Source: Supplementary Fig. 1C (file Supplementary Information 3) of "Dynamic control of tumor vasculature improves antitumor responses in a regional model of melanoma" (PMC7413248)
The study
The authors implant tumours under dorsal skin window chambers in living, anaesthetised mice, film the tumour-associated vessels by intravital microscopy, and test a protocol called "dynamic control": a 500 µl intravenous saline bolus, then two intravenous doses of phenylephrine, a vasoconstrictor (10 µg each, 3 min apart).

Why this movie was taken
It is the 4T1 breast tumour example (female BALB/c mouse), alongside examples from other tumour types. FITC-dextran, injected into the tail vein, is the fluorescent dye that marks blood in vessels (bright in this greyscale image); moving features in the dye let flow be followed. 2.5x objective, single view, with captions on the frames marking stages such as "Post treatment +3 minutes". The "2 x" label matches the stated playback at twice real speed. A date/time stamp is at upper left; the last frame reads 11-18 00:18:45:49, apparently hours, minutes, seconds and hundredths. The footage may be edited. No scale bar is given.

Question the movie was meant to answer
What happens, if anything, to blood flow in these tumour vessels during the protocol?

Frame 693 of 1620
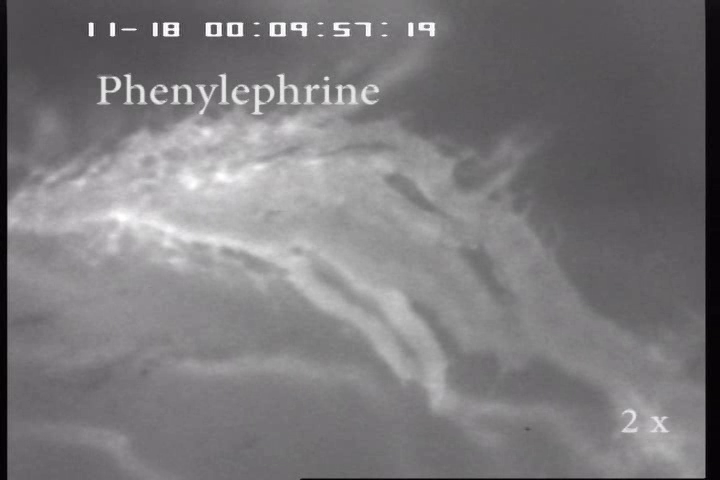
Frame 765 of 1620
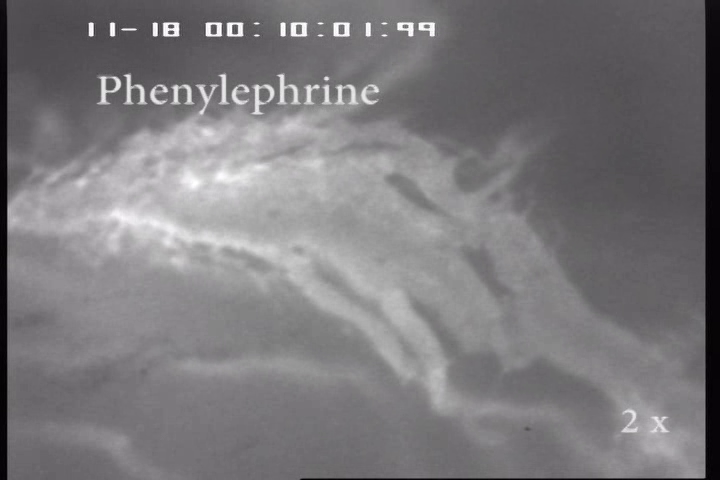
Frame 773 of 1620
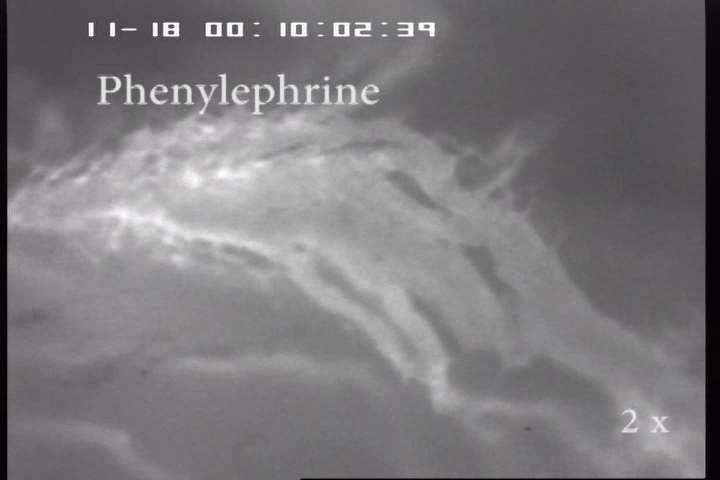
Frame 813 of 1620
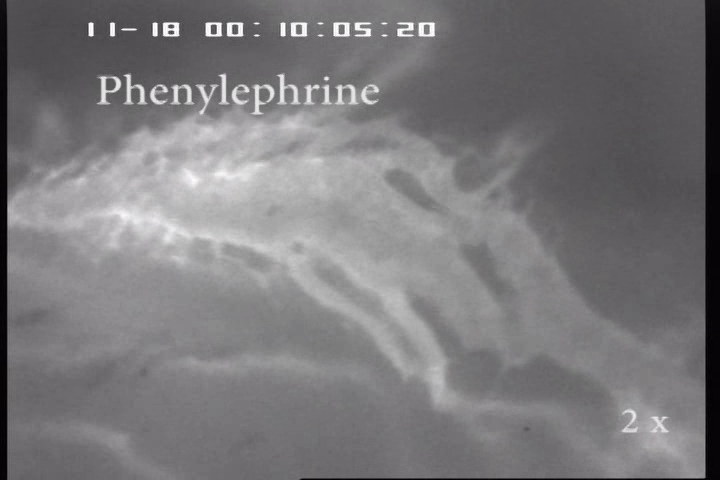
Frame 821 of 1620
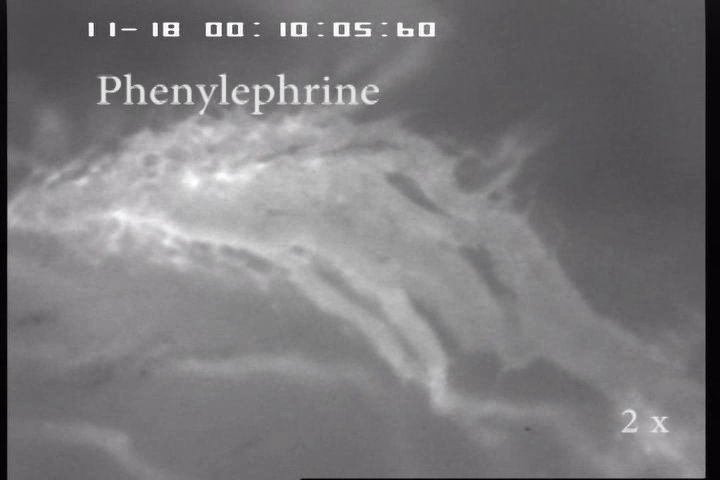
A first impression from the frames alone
Branch blood and trunk blood may run side by side through the sheet without mixing. Seen: once the trunk blood dims, a bright strip continuous with the outer branch follows the lower margin toward the near end while the middle of the sheet is dimmer (693-1062). When reversal empties the branch, the strip also fades (1155-1305). Known: streams merging at low Reynolds number mix poorly across their boundary. Inference: the strip is a streamline fed by the branches, so one tumour channel can carry blood from two sources to different destinations. This would give neighbouring regions different drug or oxygen delivery although all look perfused. A separate marginal vessel is the main alternative.

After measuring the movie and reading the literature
Two blood streams partly separate in one vessel
In one mouse breast tumour, blood from a side branch seems to run as a ribbon along the edge of a wide vessel, beside the main stream and blending with it only gradually; no wall was found between them, but one hidden in depth cannot be excluded.

This is one vessel in one animal, and no depth data exist, so a second vessel stacked over the sheet cannot be excluded. Within that limit the reading is probable, in narrower form.

The 4T1 vessel is a broad sheet joined along its lower side by two branches. Under phenylephrine and three minutes after treatment, dye features move up the branches and leftward through the sheet. It therefore collects blood at those times; venous identity is inferred. Strip and sheet head the same way, so the idea that they feed different regions is unsupported.

The bright strip is real: 30-43 counts above the sheet early after treatment, in 5 of 5 zones. But 14-21 counts remain at the end of that segment, so about half is fixed stain or small vessels. What fades is one ribbon continuous with the outer branch.

Is there a wall? Across strip and sheet, velocity rises without a valley at the strip's inner edge in 2 of 3 measurable segments (4 of 4 half-lengths). The island between the branches, a known gap, is detected in 3 of 3. The third segment, during reversal, counts against me: it is noisy, with valleys of about 40%, one close to the strip's edge, though not reaching zero.

Does the margin follow its branch? At +3 minutes the branch is the dimmer source, and the margin becomes darker than the sheet in 5 of 5 zones, though two are near zero and some sheet pixels are saturated. Relative to baseline, the margin/sheet ratio falls in 5 of 5. Across six states the margin's contrast tracks branch-minus-trunk brightness. Shared subtraction inflates that. In a separate fit the branch weight falls from 1.00 to 0.65 along the strip, while the trunk weight rises from 0.40 to 0.93. With six points this is indicative, and it speaks against 'without mixing': the streams blend, or blur, with distance.

Timing is less tidy. In the single reversal the branch mouth halves at frames 1075-1108, the strip at 1069-1141 (median 1114, not ordered by distance) and most of the branch at 1129-1177. Simple retraction would clear the mouth last. A larger backward draw of sheet blood could explain this; it is untested.

CT26 shows a similar dark band, 1 of 2 movies and suggestive only. The paper reports only slowing, reversal and recovery here; Figures 1-3 do not show this vessel. Merging streams have been simulated. What is left as new is a living tumour example with a contrast sign change: a modest new case of expected low-speed flow.

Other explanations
(a) Separate vessel alongside or overlapping the sheet in depth, about 15%. For: lattice vessels just below the strip; valley near its inner edge during reversal; widefield optics. Against: no valley in the other two measurable segments; gradual intensity slope on the sheet side; trunk weight rising along the strip. A branch-fed separate vessel would also pass the sign test, so that test does not separate the two.
(b) Stain or leak in the wall only, about 4%. For: about half of the contrast is static. Against: 15-25 counts vanish within seconds, and the sign changes at +3 min.
(c) Thin tapering edge, focus or exposure, about 4%. For: a thin margin would look darker beside a bright trunk; focus shifts occur. Against: margin/sheet fell against baseline in 5 of 5 zones, and the early-late change is ribbon-shaped.
(d) Plasma margination as the whole cause, about 2%. Against: continuity with one branch and the sign change.

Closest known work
Nearest opened: PMC4735796 (passages), a 2-D simulation in which two streams enter a converging microvessel and merge, with two velocity peaks and a cell-free region at the tip. Same: converging microvessel streams. Differs: simulated red cells, not two dye-marked sources in a living tumour; the passages read do not follow which source the blood came from. Left as new: an in vivo tumour example with a contrast sign change and reversal.
PMC6503071 (passages): simulated networks with mergers, wall shear stress; no source-stream tracking in the passages read.
PMC4605724 (passages): venular network with dextran 500; no mixing passage found.
PMC8426228: opening of abstract only, not opened.
Memory lead, not tested: lamellar filling of retinal veins in fluorescein angiography. All ten searches used; none returned a matching tumour report, but the index holds only openly licensed titles and abstracts.

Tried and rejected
Forward transit delay: rejected, because strip half-falls (1069-1141) are not ordered by distance and flow is already reversing. 'Different destinations': not supported; strip and sheet both move left under phenylephrine and at +3 min. 'Without mixing': too strong. Speckle velocity at baseline and bolus: near noise in strip and sheet. First 2-D motion maps gave no clear vectors in the strip. CT26 motion during phenylephrine: no usable vectors. Lamination inside the reversed branch: confounded by wall stain.

